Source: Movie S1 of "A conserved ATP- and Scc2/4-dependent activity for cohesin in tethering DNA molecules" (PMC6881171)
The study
The authors purify budding yeast cohesin (Smc1, Smc3, Scc1, Scc3) and its loader Scc2-Scc4, and use DNA curtains and optical tweezers to test what cohesin does to DNA and what it requires.

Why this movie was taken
It belongs to the DNA curtain experiments. There are no cells: λ-DNA molecules (48.5 kb) are anchored at both ends between nanofabricated barriers and pedestals in a flow cell and filmed by TIRF microscopy. Green is DNA stained with YOYO-1; magenta is cohesin labelled on Scc1-HA3 with antibody-coupled quantum dots. The panels appear to be merge (left), cohesin (middle) and DNA (right). The text describes low salt with ATP; the methods add Scc2-Scc4 before injection. Whether a high-salt wash is included here is not stated. The printed clock (min:s) runs from 0:04 to 24:19, about 5 s per frame. No scale bar is shown; the dotted lines and the label "1" are not explained.

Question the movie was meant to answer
What happens to the cohesin signal and to the arrangement of the stretched DNA over time?

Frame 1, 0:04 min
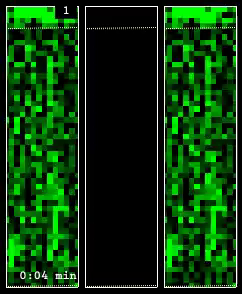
Cohesin is a ring-shaped ATPase: Smc1 and Smc3 are long coiled-coil arms whose heads bind ATP, Scc1 closes the ring across those heads, and Scc3 helps it hold DNA. In cells it ties sister chromatids together and helps fold chromosomes. Other work shows that Scc2-Scc4 stimulates its ATPase and helps load it onto DNA, where it can encircle the duplex and slide. Here the system is reduced to λ-DNA held at both ends, so a ring that has loaded cannot easily slip off an end. The double tether also limits how far a molecule can shorten, depending on its slack. The experiment can therefore ask whether cohesin binds, stays or moves, and whether it draws DNA segments or neighbouring molecules together.

At 0:04 the DNA appears bare of detectable cohesin: the Scc1 quantum-dot channel is empty, although unlabelled complexes would go unseen. YOYO-1 gives a weak, broken line running lengthwise, consistent with at least one extended duplex, and a strong band beyond the upper dotted line, which could be DNA collected at the barrier or dye stuck there. The DNA signal is too noisy to count molecules or judge their slack, so its patchiness should not be read as compaction. This is the starting state, before any visible cohesin binding.

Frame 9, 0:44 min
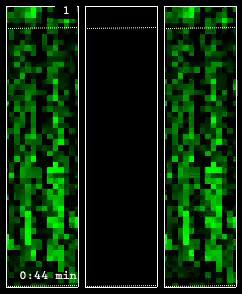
Cohesin still has not visibly loaded: the Scc1 quantum-dot channel stays empty for the first 44 s, so nothing seen in the DNA so far can be tied to labelled complexes. The protein may not have reached this part of the flow cell yet, but the injection time is not marked.

The DNA between the anchors remains extended. By 0:44 YOYO-1 outlines two roughly parallel, broken tracks with a darker gap between them, so this field probably holds at least two neighbouring duplexes rather than one. Their separation would be the baseline for judging later bridging, although the tracks flicker too much to follow their motion.

The clearest change is a drop in stray YOYO-1 signal. The haze between the anchors falls by about a third while the tracks keep most of their staining, so the DNA stands out better; the band beyond the upper dotted line also falls, unevenly. Washing out of free dye, bleaching or a focus change could explain this without cohesin.

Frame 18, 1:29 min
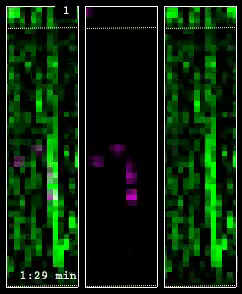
Labelled cohesin has reached the DNA and at least some of it now associates with one duplex. Scc1 quantum dots first appear at 0:49, near and just below mid-span; by 1:29 two foci overlap the right-hand YOYO-1 track. Their arrangement varies, with an elongated patch at 1:04, several patches spread along the DNA at 1:14, one at 1:24 and two at 1:29. Sliding of loaded rings could contribute, but so could dot blinking, binding and release, and sideways DNA motion. No consistent direction emerges, so nothing here indicates motor-like travel, and co-localisation alone does not prove that the DNA is encircled.

A weaker focus lies left of that duplex from 1:09, joined by a second from 1:19; they could be on a fainter DNA or stuck to the surface.

The right-hand duplex becomes a narrower, more continuous line while the left track sinks into the background. The left track shows no sideways shift toward its neighbour, so it has probably dimmed or left focus rather than been drawn across. The bound DNA still spans most of the gap, so there is no clear compaction.

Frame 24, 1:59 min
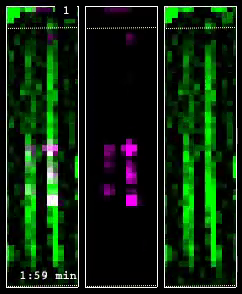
Cohesin accumulates on both duplexes and largely stops moving. On the right-hand DNA, a third Scc1 focus appears above the first two at 1:39. All three brighten and hold nearly constant positions to 1:59, while a weaker one emerges near the upper anchor from 1:44. The brightening could mean more complexes joining each site, although steadier dots or better focus would look similar.

The scattered left-hand foci line up by 1:39 and coincide with the second duplex as its YOYO-1 line returns, so they were probably on DNA rather than stuck to glass. That DNA lies clearly apart from its neighbour along its whole length.

Such stable foci fit sliding poorly as the explanation for the earlier shifts. In low salt, charge contacts with DNA probably hold cohesin in place; clustering is possible too. Both DNAs load mainly around mid-span, perhaps from sequence preference, but neither visibly shortens.

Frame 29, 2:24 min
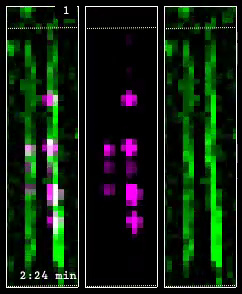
Cohesin keeps loading, and the right-hand duplex gains two more stable sites. About a third of the way down from the upper anchor, an Scc1 focus shows briefly at 2:09, is missing at 2:14, then returns bright and holds from 2:19. That suggests a weak first contact before firm binding, though dot blinking would look the same.

Below mid-span, the lowest focus stretches into a streak along the DNA at 2:14 and resolves by 2:19 into two: one slightly above the original position, one clearly below. A complex sliding during the exposure, or new arrivals beside bound cohesin, could explain this. So "largely stops moving" was too strong; some complexes may still diffuse before settling.

The focus between these sites dims, probably by release or dot loss. On the left duplex, three foci persist at heights close to those on its neighbour, which fits sequence preference if both DNAs share an orientation. Both remain extended and separate, so binding alone has not visibly compacted or bridged them.

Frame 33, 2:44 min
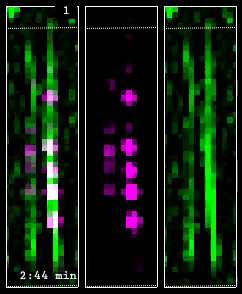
The right-hand duplex now carries five strong cohesin sites, four clustered from mid-span downward. The Scc1 focus that had dimmed by 2:24 recovers by 2:29 at nearly the same position, merges at times with the focus below, and is again distinct at 2:44. My earlier inference of release or dot loss is therefore less likely: dot blinking fits well, although rebinding at a favoured site or recruitment by neighbouring complexes would look similar. A faint focus also persists near the lower anchor.

The left duplex keeps its three mid-span foci but shows less settled binding higher up. One focus appears at 2:34, is gone at 2:39, and a weak signal lies closer to the upper anchor at 2:44. Sliding could produce this, as could separate brief binding events; 5 s sampling cannot distinguish them.

The strong sites keep their spacing and both DNAs remain extended and separate, so denser loading still produces no visible compaction or bridging.

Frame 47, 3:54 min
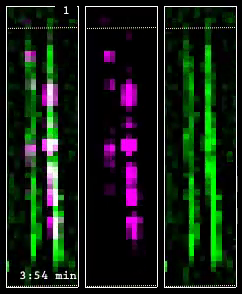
Cohesin now widens the occupied stretches on the right-hand duplex rather than only brightening fixed points. The two Scc1 foci below mid-span nearly join by 3:29, the lowest site spreads toward the lower anchor, reaching furthest at 3:44, and the upper site extends toward the upper anchor by 3:44. New complexes landing beside bound ones, or short-range sliding, probably explain this; quantum-dot glare may enlarge it. The faint signal near the lower anchor lies progressively closer to the lowest site until 3:19, so it could be one complex diffusing in.

The left duplex redistributes. Two foci in its upper part hold position from 2:54, so binding there, which I called less settled, has now stabilised. Around mid-span, the main focus brightens to about 3:19 and then weakens, while its neighbours fade, through release, sliding or dot blinking. Dim Scc1 signal flickers across the gap between this focus and its right-hand partner, strongest at 3:09; the DNAs there stay apart, so glare is the likeliest cause.

Cohesin sites still do not converge, and both DNAs stay extended and apart: occupancy rises without visible compaction or bridging.

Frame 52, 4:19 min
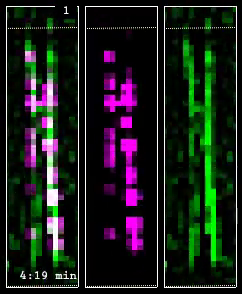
Cohesin now loads quickly onto the left duplex and makes the first strong candidate contact between the two DNAs. At 4:04 a bright Scc1 focus appears there abruptly, just below the second upper site and beside the upper site of the right-hand duplex. From its first frame it reaches toward that neighbour, and the link persists to 4:19. Its sudden appearance suggests a complex, or cluster, arriving from solution rather than sliding in. Cohesin holding both duplexes could explain the link, but so could overlapping quantum-dot glare from two bright sites. YOYO-1 shows only a faint sideways extension there, and the duplexes have not clearly drawn together, so bridging is a possibility, not a finding.

Elsewhere on the left duplex, the mid-span signal lengthens into a streak by 4:09, and a focus emerges near the lower anchor by 4:19, so the fading I noted was not lasting loss of cohesin. On the right, a weak site above mid-span brightens at 4:19. Both DNAs remain extended.

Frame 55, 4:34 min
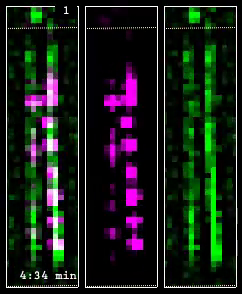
Cohesin binding is now uneven: the left duplex loses its uppermost site while the strong sites on its neighbour hold. That Scc1 focus dims by 4:29 and is gone at 4:34, and the one below it weakens. YOYO-1 still marks DNA at the lost site, so the duplex has not simply left the imaging layer. Cohesin release is plausible, but quantum-dot blinking could also explain it. My statement that upper-left binding had stabilised was therefore premature.

On the right, the signal between the mid-span site and the next one down disappears, and the broad lowest site separates into two foci. Loosely held complexes between firm sites may have left or slid into them, although dot flicker could contribute.

The Scc1 link between the duplexes persists, but the faint sideways YOYO-1 extension there is no longer distinct. This weakens the DNA evidence for bridging. Both DNAs remain extended and apart, with no visible compaction.

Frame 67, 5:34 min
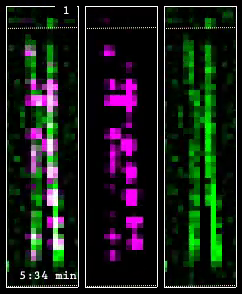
Cohesin strengthens the possible contact between the two duplexes while a nearby site weakens. The Scc1 link, still uneven at 4:34, becomes a bright, continuous bar by 5:04 and holds to 5:34. More complexes joining there, perhaps some gripping both DNAs, could explain this, but so could merged quantum-dot glare. By 5:34 the left duplex's YOYO-1 line lies slightly closer to its neighbour from the link downward, but that shift is within earlier flicker, so bridging remains unproven.

On the right duplex, the next site below the link shrinks by 4:59 and stays weak to 5:34. Faint signal between it and the link allows for cohesin sliding upward, though release or dot loss is equally possible.

The left duplex regains the weakened site above the link from 5:04. Its uppermost site flashes briefly at 4:49, displaced sideways from the DNA, and then shines steadily on it at 5:34, so my suggested release there was either blinking or followed by rebinding; the displaced flash could be a complex arriving from solution. Two foci persist near its lower anchor. Neither DNA visibly shortens.

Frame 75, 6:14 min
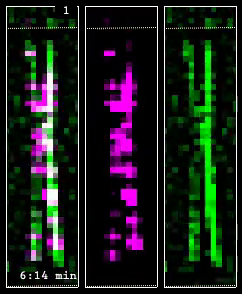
Cohesin now appears to hold the two duplexes together, and the DNA itself begins to support this. Below the first link, Scc1 signal newly connects the DNAs at two more places: a thin bar lower down, present from 5:39 and lasting to 6:14, and a broader mid-span patch where the two signals merge by 5:54. In the YOYO-1 channel, the left duplex bends into its neighbour between the link and mid-span from 5:39 and keeps returning there, with a brief partial separation at 5:59. On average the gap just above mid-span falls from about 3 camera pixels to under 2, while the DNAs near the anchors stay as far apart as before. At 6:14 the left line steps sideways into its neighbour just below the link and is barely visible separately until below mid-span. Cohesin bridging, perhaps spreading as thermal motion brings nearby DNA within reach, would explain this; dim staining could still hide part of the left duplex.

On the right DNA, cohesin extends upward from the link by 6:14, and the weakened site below it recovers, so its loss was not lasting. The lower DNA segments stay apart, and lengthwise compaction is still not evident.

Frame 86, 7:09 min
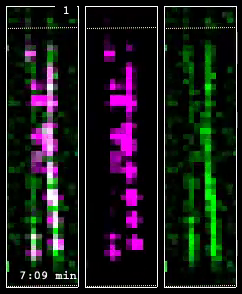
Cohesin probably keeps the two duplexes paired around mid-span. The left YOYO-1 line bends into its neighbour there at 6:24, follows a similar path at 6:34 and 6:44, and by 6:59 clearly joins it below the first link, then parts again lower down. A bend recurring beside the same Scc1 patch is better explained by a lasting tether than by chance sideways motion, though at 7:09 the left DNA is too dim there to confirm contact.

At the first link itself, the DNAs remain visibly apart. One cohesin, about 50 nm long, should not span a resolved gap; that bar probably reflects quantum-dot glare, clustered complexes or DNA motion during exposure.

The lower bar holds to 6:59, then dims by about half across the gap by 7:09, while the left signal becomes diffuse up toward mid-span. Sliding, dot loss or weakened binding could explain this, but dimming cannot show release. Both DNAs still span the gap without visible lengthwise compaction.

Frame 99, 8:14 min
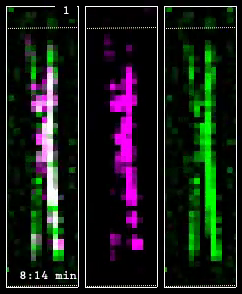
Cohesin now holds the two duplexes together along a longer stretch of mid-span. From 7:19 to 8:04 the left YOYO-1 line repeatedly slopes into its neighbour beside the same Scc1 patch. By 8:14 the two share one broad, bright segment there and separate again below it. The left-hand Scc1 signal in this patch also moves inward, as expected if bound cohesin travels with the DNA being drawn in. Zipping probably explains this: one tether keeps the adjoining DNA close, so more complexes can capture both duplexes. Passive capture would suffice, without motor activity.

The lower bar breaks up at 7:14, returns within seconds and keeps flickering, then loses its left end at 8:14; blinking dots or a weakly held complex would fit. On the right duplex, cohesin fills gaps below mid-span into a nearly continuous tract by 8:14, probably through new binding or short slides. Left-hand foci near both anchors dim, through release or quantum-dot loss. Both DNAs still reach toward their anchors, so this is pairing between molecules, not visible lengthwise compaction.

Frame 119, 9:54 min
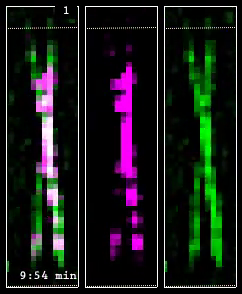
Cohesin has zipped the paired region in both directions, and the two duplexes now form a shared central trunk with a fork at each end. At 9:04 YOYO-1 still shows them apart above mid-span, but by 9:39 their upper arms converge, and at 9:54 they meet at the first link and share one bright line to below mid-span. The lower fork hovers around mid-span until about 9:39 and then drops by roughly a tenth of the visible DNA length, so the trunk grows from about a sixth to well over a third of that length. The right duplex bends inward too, as expected if bridges pull both tethered DNAs and each yields until its tension balances them.

The mid-span Scc1 signal narrows over the same period: its left shoulder shrinks by 9:39 and is gone at 9:54. Bound complexes probably moved inward with their DNA rather than left. A second link above the first becomes solid from 9:39 and may mark where zipping will continue, although the DNAs remain partly separate there.

Below the trunk the duplexes still diverge, and Scc1 fades from a short stretch of the right one just below the fork. Both DNAs still reach toward their anchors.

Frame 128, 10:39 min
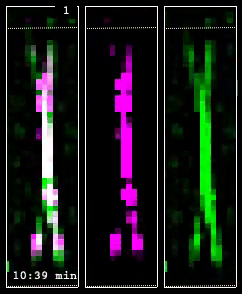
Cohesin now zips the duplexes mainly downward, extending the paired trunk by roughly a fifth of the visible DNA length in 45 s; about three quarters of this is at the lower fork and the rest at the upper one. The lower YOYO-1 fork moves to the next Scc1 site by 10:04. A faint separate left arm is visible higher up again at 10:24, but by 10:34 the fork lies near the following site and stays there at 10:39. Fork DNA probably fluctuates until cohesins capture both strands, with thermal motion supplying the close contacts, though dim staining limits how exactly the fork can be placed.

The two Scc1 sites along this stretch broaden or shift toward the left duplex, as expected if bridges draw the right DNA inward too.

The left focus near the lower anchor brightens from 10:04, through recruitment or steadier dots, but the arms there remain apart. Fixed anchors should make further zipping costlier as the fork widens. Both DNAs still span the gap, without visible lengthwise compaction.

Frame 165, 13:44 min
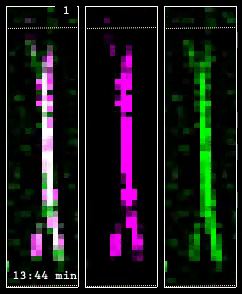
Cohesin zips the upper fork past the second link early in this interval, and then pairing nearly stalls. At 10:39 the left YOYO-1 arm still runs beside the trunk there; by 11:09 to 11:39 it has merged, and by about 12:20 the fork has risen by roughly a tenth of the visible DNA length. This supports that link as a site of further zipping. From then to 13:44 the upper fork mostly fluctuates near the same height, while the lower one stays close to its 10:39 position. About 70% of the visible length is now paired.

The short arms now splay steeply toward their fixed anchors, so tension probably opposes further capture. Too few cohesins on the left arms could also limit it, although a bright Scc1 focus on the lower one has not closed that fork.

Cohesin still fills in along the DNA: the Scc1 gap below mid-span narrows by 12:14, and signal on the lower right arm becomes more continuous. YOYO-1 dims for about 20 s around 13:05 and is bright again by 13:24 with Scc1 unchanged, so this is a focus or illumination dip, not loss of DNA. Neither DNA visibly shortens lengthwise.

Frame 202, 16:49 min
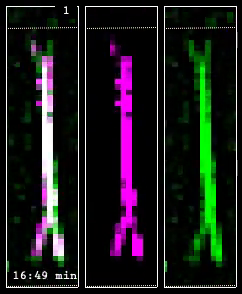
Cohesin now fills the gaps in the paired trunk and loads onto the lower left arm, but zipping advances only slightly. At 13:44 that arm carries an isolated Scc1 focus. By 14:14 signal branches from the lower fork toward it, and by 14:44 it nearly lines the arm. The branch then draws inward as the YOYO-1 fork settles a little lower by 16:19 to 16:49, roughly a twentieth of the visible DNA length. New complexes beside the junction probably capture both DNAs when thermal motion closes the fork.

At the upper fork, Scc1 spreads across both duplexes by 15:14, yet the fork barely rises; signal on the right arm above it disappears through release, sliding or dot loss. With the lower left arm now well occupied, scarce cohesin is a less likely limit there, and tension from the fixed anchors a more likely one. The DNAs do not visibly shorten.

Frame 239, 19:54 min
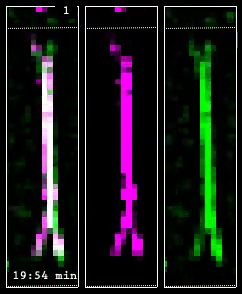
Cohesin now maintains the paired DNAs more than it extends the pairing. Over these three minutes the upper YOYO-1 fork fluctuates around the same height. At the lower fork, Scc1 closes in just below the junction by 18:24 and stays there, but the DNA junction hardly moves. This plateau, with both lower arms still carrying cohesin, fits a balance between bridge formation and tension from the fixed anchors. Many bridges probably share that load, so individual complexes could detach without opening the trunk; the merged Scc1 signal cannot show such turnover.

The upper trunk is still tightening. Its YOYO-1 line narrows by about 15% and shifts slightly toward the right duplex, while the trunk around mid-span does not narrow. Two Scc1 foci on its left edge persist to 18:54, one already weakening, then fade by 19:24; by 19:54 one is weak and the other almost gone. Bound cohesin may have moved inward with the left duplex, though release or dot loss could also explain the fading.

YOYO-1 dims for about 10 s at 17:44 to 17:49 and recovers without the DNAs separating. Neither DNA visibly shortens lengthwise.

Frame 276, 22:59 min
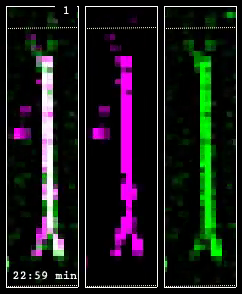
Cohesin holds the two duplexes in a stable paired state, with no sustained zipping or unzipping over these three minutes. Both YOYO-1 forks fluctuate around their earlier positions, and Scc1 still lines the shared trunk almost continuously. This extends the plateau and fits many bridges sharing the load against tension from the fixed anchors, although exchange of individual complexes would be hidden within the merged signal.

The upper trunk keeps the narrow width it reached earlier, so the left duplex has not loosened from its partner there. Scc1 on its left edge is less steady: one focus stays at the same height, brightens at 21:59 and fades again by 22:29, while the one below briefly reappears. Dot blinking or rebinding explains this better than movement of the DNA.

Signal on the upper left arm declines from about 22:39 to 22:59, through release or dot loss. Two Scc1 spots also appear away from the DNA at 22:59, in that frame only, probably labelled cohesin or free quantum dots passing near the glass, with no visible effect on the pairing. Neither DNA visibly shortens lengthwise.

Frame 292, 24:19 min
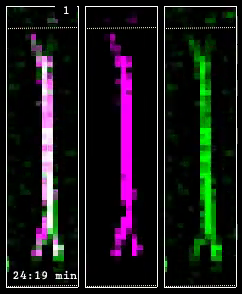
Cohesin keeps the two duplexes paired to the end of the recording. The YOYO-1 forks hold their places and Scc1 lines nearly the whole trunk, so the plateau reached at about 17 min persists, as expected if many bridges share the load against anchor tension. Small changes continue within it: Scc1 fills the notch on the trunk's left edge below mid-span by 24:04, while its signal on the right edge just below narrows. Local binding, short slides or dot blinking could explain both. The upper left arm dims further to 23:09 but regains its signal by 23:24, so its weakening was not lasting release. The two spots off the DNA are already gone at 23:04, as expected for transient, non-specific material.

Over the movie, cohesin loads first, then bridges neighbouring DNAs and zips them together without visible lengthwise compaction. The double tethers may limit shortening, however, and this movie alone cannot show whether pairing needs ATP or Scc2-Scc4, or whether cohesin encircles both DNAs.

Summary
Cohesin, a ring-shaped ATPase, bound two neighbouring, doubly tethered DNAs and then joined them side by side. No labelled cohesin was visible until 0:49. By 2:44 the right duplex carried five strong Scc1 sites and the left several weaker ones, while the DNAs still ran apart. A possible Scc1 link appeared at 4:04, but the DNAs stayed visibly apart there; YOYO-1 first shows them drawn together from about 5:39, lower down, between that link and mid-span. Pairing spread from there: a shared segment by 8:14, upward to the first link and downward past mid-span by 9:54 (over a third of the visible length), mainly downward to 10:39 (over half), and up past the second link by about 12:20 (about 70%). Thermal motion probably brought adjacent DNA within reach, and cohesin captured it. Scc1 filled the trunk, but zipping slowed and reached a plateau near 80% at about 17 min, which held to 24:19 with a fork at each end. The upper trunk still tightened slightly until about 20 min. Tension from the fixed anchors probably opposed further pairing. Neither DNA visibly shortened lengthwise.

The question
The movie answers the descriptive question clearly for this DNA pair. Cohesin signal goes from absent (0:04) to separate foci (2:44) to a nearly continuous line (24:19), while two parallel DNAs (2:44) become one trunk with forked ends (10:39, 24:19). The frames at 6:14 and 8:14 show the transition. Two companion recordings of other pairs, Movies S2 and S3, show the same order of binding and then pairing. The result supports cohesin bridging between molecules.

The mechanism is only partly answered. There is no cohesin-free, no-ATP or no-loader comparison, and the companions are repeats rather than controls, so they cannot show what pairing requires, whether rings encircle both DNAs, or whether the bridges resist high salt. Other work keeps more than one mechanism open. Yeast cohesin with its loader can bridge and cluster DNA without ATP, sensitive to salt (PMC7875533), whereas fission yeast cohesin captured a second DNA topologically only if it was single-stranded (PMC5786502). Absence of visible compaction does not exclude loop extrusion, because double tethering may limit shortening.

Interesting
1. Loading precedes pairing by about five minutes, and the two companion pairs also draw together only at roughly 6.5 to 7 min, after cohesin has bound. Capturing a second DNA may be a separate, slower step, or may need enough cohesin or a chance close approach. The order is fairly certain, its cause is not. Test: vary cohesin concentration and DNA spacing, and add a second DNA after washing away free cohesin.

2. Zipping stalls at two stable forks although cohesin occupies the lower arms. A companion pair whose DNAs start closer together (S3) closes over most of its length within about 20 to 30 s, while a wider-spaced one (S2) pairs slowly and leaves its lower part open. This fits a balance between capture and the cost of pulling anchored DNA sideways; I am moderately confident, with only three pairs. Exchange within the trunk is unknown. Test: vary slack and spacing, measure the force needed to unzip pairs with optical tweezers, and chase with differently labelled cohesin.

3. At 2:44 mid-span foci lie at similar heights on both DNAs, which could mean sequence-preferred binding. Confidence is low: over the next minute only about half of the left-hand sites have a partner on the right, the match is no clearer in S2, and DNA orientations are unknown. Optical spillover is not supported, because the paired foci did not brighten together. Test: map sites on many λ-DNAs of known orientation, then reverse the orientation.

